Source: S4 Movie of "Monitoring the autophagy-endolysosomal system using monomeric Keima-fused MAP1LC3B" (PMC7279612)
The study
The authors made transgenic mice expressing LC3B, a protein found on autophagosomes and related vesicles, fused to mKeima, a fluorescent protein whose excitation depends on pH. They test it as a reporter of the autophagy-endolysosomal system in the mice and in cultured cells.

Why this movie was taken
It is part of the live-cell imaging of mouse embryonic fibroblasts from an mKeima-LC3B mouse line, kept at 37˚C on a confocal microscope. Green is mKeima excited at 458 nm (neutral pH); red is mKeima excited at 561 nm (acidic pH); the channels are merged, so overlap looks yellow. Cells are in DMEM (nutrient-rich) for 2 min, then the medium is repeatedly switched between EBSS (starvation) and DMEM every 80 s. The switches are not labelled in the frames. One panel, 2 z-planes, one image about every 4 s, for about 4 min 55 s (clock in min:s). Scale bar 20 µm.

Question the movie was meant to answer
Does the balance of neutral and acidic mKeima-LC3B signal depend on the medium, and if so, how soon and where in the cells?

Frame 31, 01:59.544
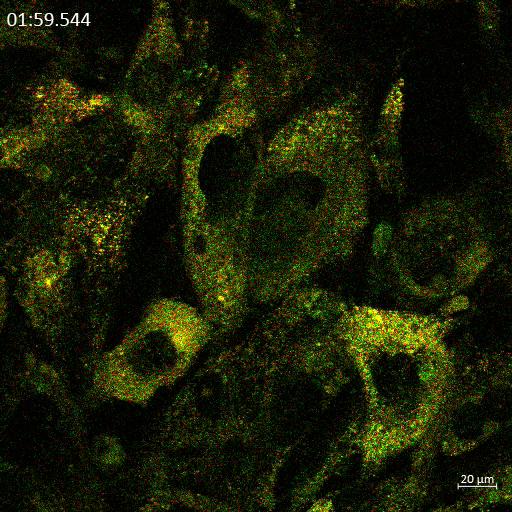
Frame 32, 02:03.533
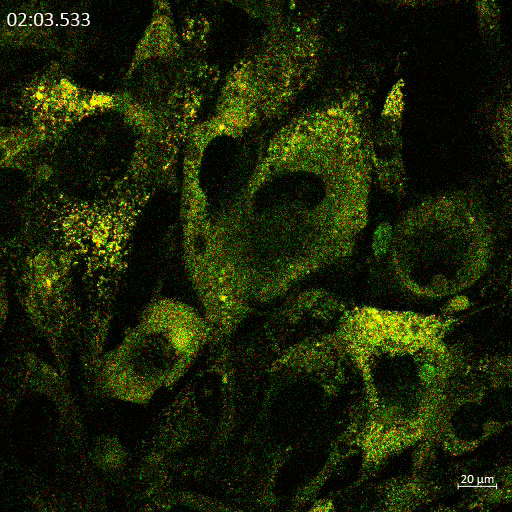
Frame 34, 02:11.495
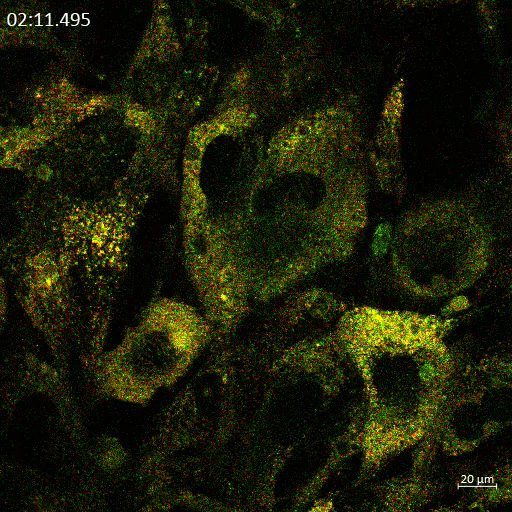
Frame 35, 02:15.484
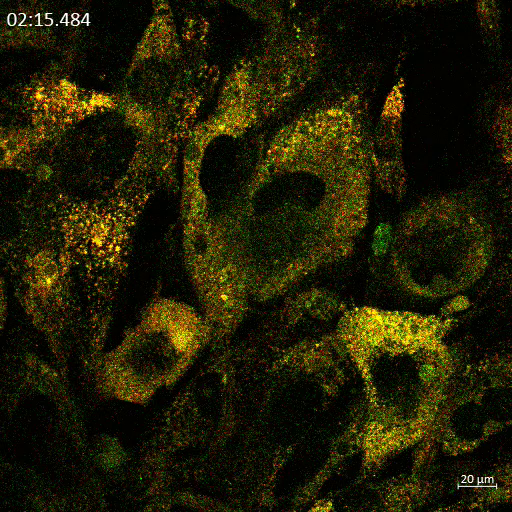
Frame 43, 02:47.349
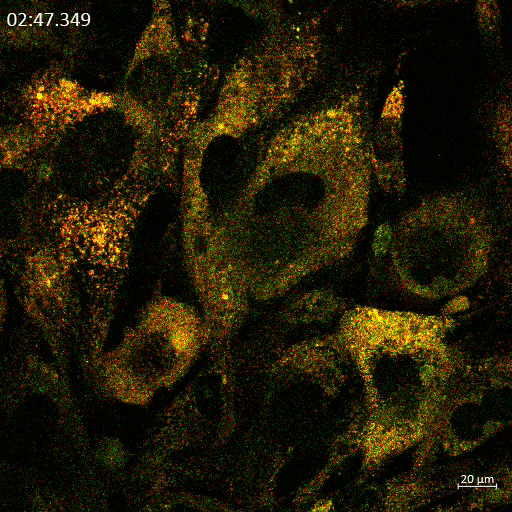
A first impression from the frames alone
Puncta and diffuse LC3B change their apparent acidity by nearly the same factor at every switch. Seen: between 01:55 and 02:03, through the acidic shift, on its reversal by 03:35, and again from 04:46 to 04:54, puncta and the cytoplasm between them move together within seconds, while the clusters keep their places. Known: diffuse LC3B is mostly cytosolic, and autophagosome formation and fusion usually take minutes. Inference: much of the signal read as vesicle acidification may be a cytosolic pH change sensed by LC3B outside lumens. This would change how the reporter is read during medium changes.

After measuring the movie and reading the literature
Spots and cytoplasm shift colour together
When the medium is switched, the acid-sensing signal between the LC3 spots changes about as much and as fast as the signal in the spots, so this movie alone cannot show that only the insides of vesicles changed pH, although chloroquine controls count against a simple change in cytoplasmic pH.

The cause named in the finding is untested: no free reporter, lipidation-deficient LC3 or cytosolic pH sensor was filmed, and the one available test, the switch under chloroquine, came out against it. The observation itself is sound.

mKeima changes its excitation with pH, so LC3 carrying it should look redder in acid. The authors saw fibroblasts redden within seconds in starvation medium and green again on return, and read this as vesicle lumens changing pH. The first reader noticed that the cytoplasm between spots did the same.

Counting 64-pixel tiles of this field, the diffuse signal shifts acid in 50 of 50 tiles (median 1.42-fold) and locally corrected spots in 49 of 50 (1.35). On return, 47 of 47 tiles fall for both (0.48, 0.52). The third switch is one frame: 49 of 49 and 47 of 49. Diffuse tiles in unswitched medium: 0 of 50. Pixels over 4 um from any detected spot shift fully, with no lag at 4 s. Spots shift slightly less, mostly the brightest ones. Cells first turn greener during exchange, and acid comes at about 2:11. Joint shifts recur in S7, S9 and S11 but in only 1 of 49 diffuse tiles on same-medium exchange (S1).

A cytosolic pH change would produce this. Chloroquine, which neutralises acidic vesicles, counts against it. In cells held in chloroquine, 0 of 21 diffuse tiles shift once settled; when chloroquine is added with starvation medium, diffuse signal later falls with the spots in 45 of 45 tiles. So either much of the diffuse signal is unresolved acidic compartments, or the reporter sits near its neutral floor in chloroquine and cannot register the cytosol. Dark nuclei suggest little free reporter. Full shifts far from spots argue against blur alone. A brief nuclear rise under chloroquine coincides with loss of intensity and decides nothing.

The paper reports the switch and the chloroquine block but plots no spot-versus-diffuse comparison. It says the inner face shifts more; my main-movie measurement does not support that. A reviewer suspected a medium-switch artefact. The nearest paper opened, PMC9819001, shows glutamine-derived ammonium raising lysosomal pH and changing LC3 puncta within a minute in fibroblasts. PMC10068769 shows buffer alone moving cytosolic pH. Whether either applies here is inference.

What is left as new is a measurement: spot and diffuse mKeima-LC3B shift almost equally in these fibroblasts, one movie per condition. It is a caution about reading this reporter, not evidence for a new process.

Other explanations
1. Cytosolic pH change sensed by LC3 outside lumens (about 30% as main cause). FOR: near-equal factor at all distances; overshoot in fresh DMEM and green swing during exchange; with mKeima pKa near 6.5 (established knowledge) a 0.15-0.35 unit change would suffice if R/G scales as 1/[H+] (inference). AGAINST: S16, 0 of 21 tiles shift late; S11, CQ pulls diffuse down in 45 of 45 tiles. Untested escapes: the reporter may be at its neutral floor in CQ (nucleus R/G 0.24); CQ may alter cytosolic pH; CQ media may differ in pH. The S16 nucleus does show a brief 1.27-1.33 rise, but with total intensity at 42-53%, and same-medium exchange in S1 gives 1.08-1.18 while dim, so it may be optical.

2. Purely luminal change with diffuse signal wholly blur (about 10%). FOR: CQ results. AGAINST: full shift far from spots and between Airyscan vesicles.

3. Exchange, focus, gain or display artefact (about 5%). AGAINST: S1, 1 of 49 diffuse tiles; reciprocal channels lasting about 70 s; one debris body nearly still. FOR: low-signal areas of S1 drift up to 1.24, so dim regions are not trustworthy at the 20% level.

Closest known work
Nearest opened: PMC9819001 (passages). In MEFs with pHluorin-mKate2-LC3, glutamine changes LC3 puncta within 1 min; L929 lysosomal pH rises from about 4.7 to 5.8 within 90 s via glutaminase and ammonium. Same: fast nutrient-driven alkalinisation of LC3 vesicles. Differs: luminal effect; no spot-versus-diffuse comparison in the passages read. Left as new: only the measurement that diffuse and spot mKeima-LC3 shift almost equally on DMEM/EBSS switches.

PMC7279612 (source, opened): same switch, assigned to lumens, spots and diffuse not compared.

PMC10068769 (opened at passages): HEK293 pHi 7.45 in HEPES and 7.29 in bicarbonate while lysosomal pH does not differ. Same: buffer alone moves cytosolic pH. Differs: steady state, no LC3 or Keima.

PMC9385660 (not opened): mTORC1 controls V-ATPase assembly. PMC4207750 (not opened): pH-sensitive tandem LC3 reporter.

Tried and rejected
Vesicles leading their surroundings by about 1 s in S9: rejected, red and green are misregistered at the key frame 60 (correlation 0.03). Texture reproducibility as a test for unresolved vesicles: rejected, empty background scores 0.91 too. Main-movie nuclei: too dim (R 1.6, G 5.8). Puncta shifting more than diffuse, as the text implies: not found in the main movie or on the S7 return; S7 into EBSS is even (25 of 46 tiles). In S9 fold changes into EBSS are also about equal, though vesicles are redder throughout. A dark hole inside cells as background gives ring 1.47-1.53 and 0.37-0.45: same conclusion. S16 transient as proof of cytosolic acidification: rejected, confounded by intensity loss.

